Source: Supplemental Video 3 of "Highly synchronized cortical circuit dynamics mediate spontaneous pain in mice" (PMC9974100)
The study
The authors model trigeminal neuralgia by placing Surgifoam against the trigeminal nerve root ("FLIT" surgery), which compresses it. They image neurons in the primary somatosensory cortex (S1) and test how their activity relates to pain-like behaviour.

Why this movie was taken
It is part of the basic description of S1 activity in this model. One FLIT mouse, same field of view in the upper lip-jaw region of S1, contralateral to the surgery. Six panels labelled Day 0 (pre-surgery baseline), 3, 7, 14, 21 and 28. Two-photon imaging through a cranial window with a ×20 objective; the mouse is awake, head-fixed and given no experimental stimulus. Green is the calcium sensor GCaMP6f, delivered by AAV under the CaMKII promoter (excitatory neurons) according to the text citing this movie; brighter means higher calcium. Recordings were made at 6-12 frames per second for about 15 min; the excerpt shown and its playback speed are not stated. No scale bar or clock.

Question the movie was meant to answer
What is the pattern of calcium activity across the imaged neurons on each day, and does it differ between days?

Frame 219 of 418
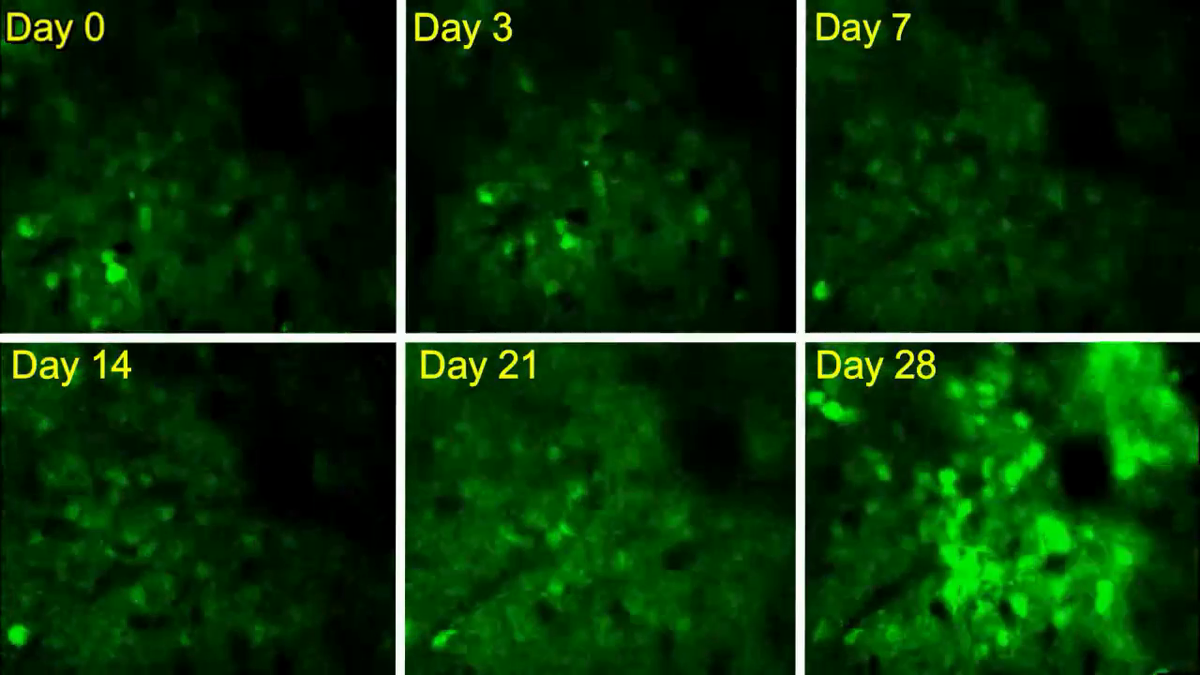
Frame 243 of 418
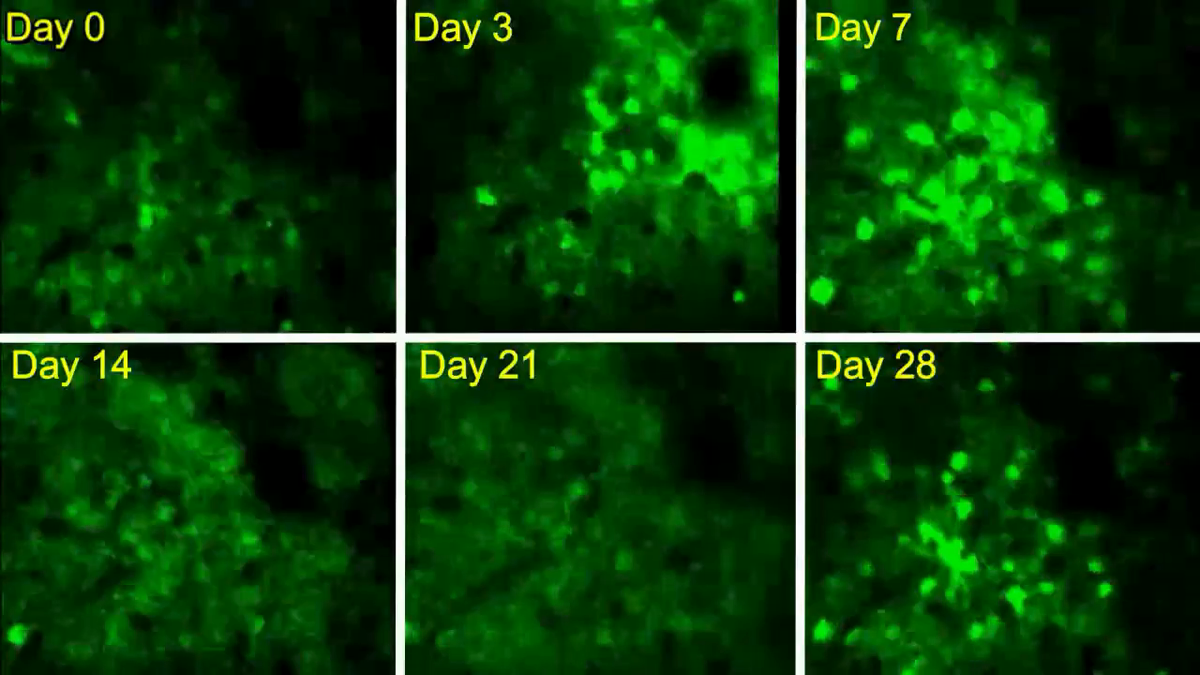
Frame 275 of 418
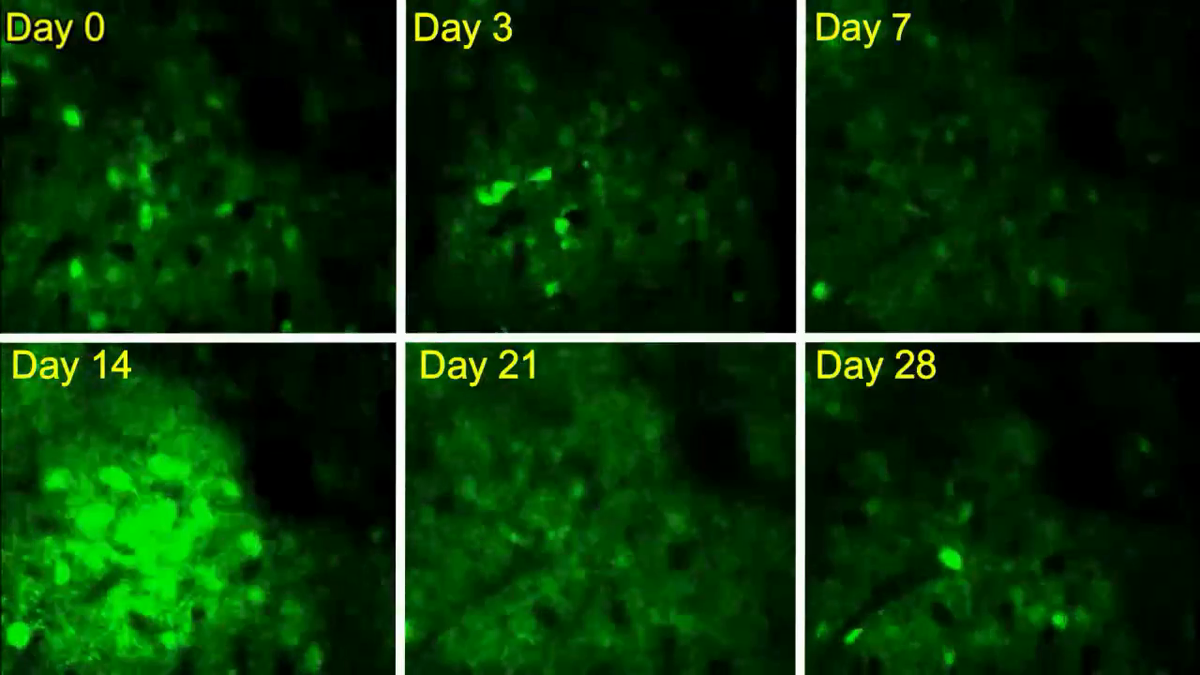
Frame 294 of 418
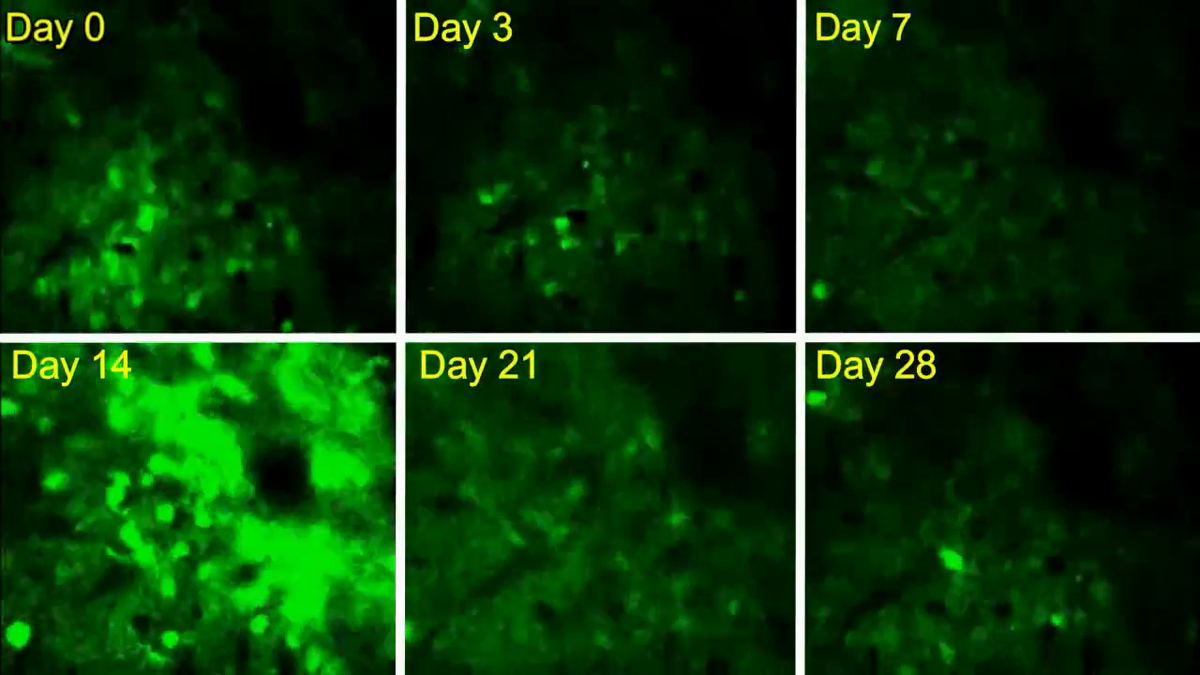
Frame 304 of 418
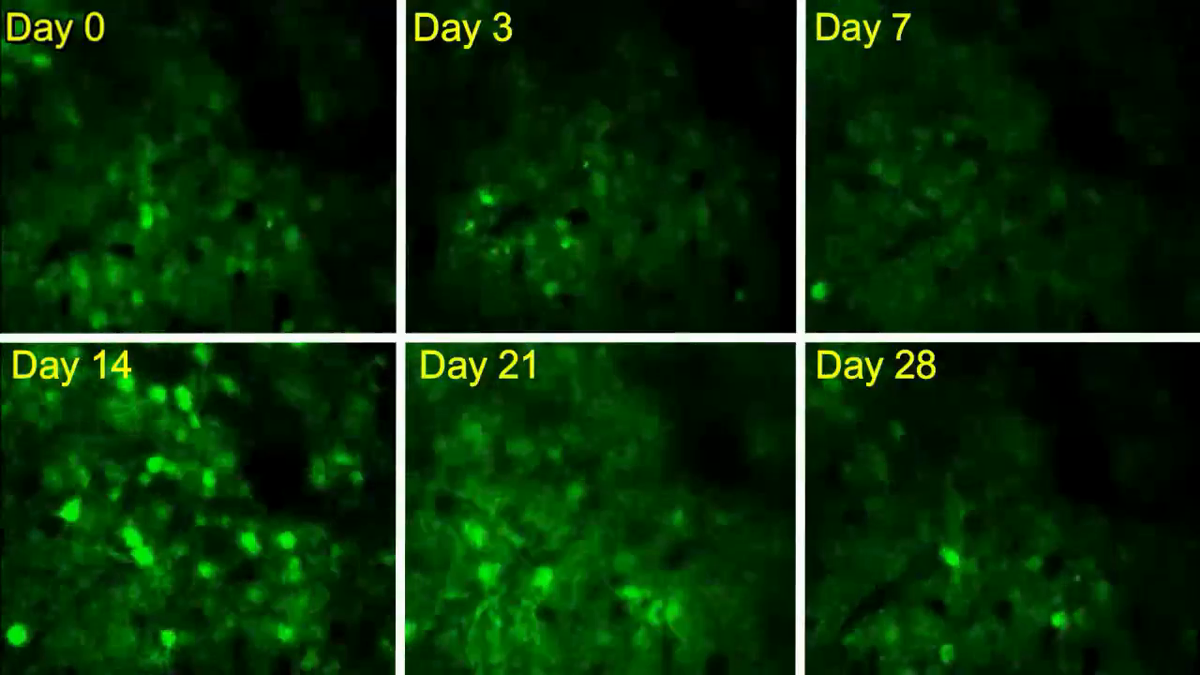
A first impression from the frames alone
Bursts are handed between two territories, with the vessel-edge column as the shared node. Seen: on Day 28 (224 to 234), Day 14 (372 to 384) and Day 21 (389 to 396), tissue across the vessel goes from bright to dim as the near side saturates. The vessel-edge column stays active in both phases. On Day 14 (275 to 294) the order reverses, from centre to edge to across. Established: horizontal excitation and lateral inhibition can both shape spread in cortex. Inference: two territories, perhaps two somatotopic patches, are coupled through the edge column, and the newly active one may suppress the other. This is more specific than a single hyperexcitable sheet.

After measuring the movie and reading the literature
Pain-model cortical bursts use two overlapping patches
In one mouse with a compressed facial nerve, 6 of 11 large spontaneous bursts in touch cortex passed from one patch to a neighbouring, overlapping patch (four one way, two the other) and 5 of 11 stayed in one; whether one patch drives or switches off the other is untested.

Several tests the claim needs cannot be run here: no raw traces, touch map, silencing, voltage recording or second mouse. Cause and mechanism are untested, and all counts come from one animal.

The first reader saw bursts pass between tissue across a vessel and the near side, with the vessel-edge strip active throughout. The pixels bear this out. Of 11 bursts on Days 7-28, 6 are sequential: 4 start on the far side and 2 on the near side. The other 5 stay put, 4 far and 1 near. On Day 28 the far tissue starts at frame 215 and the lower near side at 226; on Day 14 the order reverses, centre at 270, edge at 275, far side at 288. Day 0 has no burst.

Two spatial components account for 94-95% of the variance on each of four days, and the maps match across days (r 0.85-0.96). The territories overlap rather than meet at a line: far-only bursts fill bins 0-6 of ten in 4 of 4, and near-side starts fill bins 4-9 in 3 of 3. Six of 7 lower near-side bursts fall within 5 frames of a far burst, against 1.7 by chance, with the window chosen after looking.

Some measurements count against the reading. Two of 4 far-first bursts are graded, so a wave is not excluded. The edge strip joins 11 of 11 bursts, but its onset is intermediate in only 3 of 6, which fits overlap better than a relay. Whole-trace correlation between the sides is low (0.13-0.52). Sequential bursts are also longer.

Suppression is mixed. The far side falls no faster when the near side is bursting (5-7 frames against 3-8), and the lower near side rises in 8 of 9 far phases. Yet it drops in 1 of 9, and the far side is slightly lower and steadier in 2 of 3 near phases.

The paper reports synchronous bursts, absent in sham, with hypoactive interneurons. Figures 2, 3 and S5 and the text I read do not map burst order. Figures 1, 4-6 and the remaining supplementary figures were not opened, including treated-mouse imaging in 5, 6, S9 and S10.

The nearest opened paper shows local or spreading epileptiform events in disinhibited visual cortex. What is new is the setting and the same pair of patches over four weeks. Indicator-related waves remain a rival, weakened by the paper's sham and decompression results. The decisive test is per-cell onset maps from raw data in all five FLIT mice.

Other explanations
A slow wave crossing the field (about 0.2). For: 2 of 4 far-first bursts graded; intermediate bins in 2 of 2 near-first bursts. Against: 5 of 11 bursts confined, stopping at the same place in 4 of 4 far-only bursts.

Indicator-related slow calcium waves (about 0.1). For: confined, slow, and Days 0-28 are 4-8 weeks after AAV. Against: the paper reports none in 7 sham mice or before surgery, and loss after decompression with return on recompression; the microwave study saw none in neocortex in over 20 mice. No sham movie exists to check spatially.

Two inputs arriving in turn, such as lip, jaw or movement (about 0.1). For: either order occurs; the field is lip-jaw cortex. Untested: no touch map or behaviour record. Close timing could reflect shared drive.

Motion, focus or display artefact (below 0.02). Against: small shifts, stable cells and vessel outline, parts of one panel brighten at different times.

Added suppression by the newly active patch (about 0.15; mixed evidence, not properly tested).
- Against: FU falls from 80% to 30% in 3-8 frames in 4 far-only bursts and 5-7 in 4 bursts where BL is active. BL rises above its earlier level during far activity in 8 of 9 comparisons. FL rises in 3 of 3 near-side phases.
- For: BL drops in 1 of 9 comparisons (Day 28, 64.6 against 71.8). FU is slightly lower and steadier in 2 of 3 near-side phases (Day 7: 12.2, sd 0.5, against 14.8, sd 3.5; Day 14: 12.1, sd 1.4, against 14.2, sd 3.9). FU sits near the display floor.

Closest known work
PMC5550430 (Rossi 2017, opened, passages) is nearest: in awake mouse visual cortex with blocked inhibition, epileptiform events start as standing waves, and either stay local or spread along normal connections. What remains new: the pattern without a convulsant, in S1 of a nerve-compression mouse, with the same two sub-millimetre patches on 4 of 4 days and both orders of spread, in one animal.

PMC9974100 (source, opened): same bursts; no spatial sequence in what I read.

PMC11265795 (opened, passages): confined waves 200-300 µm across, 5-25 µm/s, after AAV indicators. Differs: hippocampus, not neocortex.

PMC9908980 (opened, passages): raised S1 correlation after nerve injury; no territories or order in those passages.

PMC11913739 (not opened, abstract): lower excitability close to an advancing seizure front; relevant to suppression.

PMC10393239 (not opened, abstract): behaviour in the same model.

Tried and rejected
- One sheet rising together: rejected by 5 of 11 confined bursts and two-part NMF.
- One sharp fixed border: withdrawn. Extents overlap over roughly bins 4-6.
- E as a fixed relay: intermediate in only 3 of 6.
- Suppression: faster decay not found, but two level measurements lean the other way, so left open.
- Smooth wave as the whole account: does not explain confined bursts; not excluded within 2 of 4 far-first bursts.
- Motion: too small.
- Day 3: displaced about 40 px and cropped; not counted.
- Speed: no scale bar or clock, so not claimed.
- Touch identity, necessity of the strip, other mice: could not be tested.

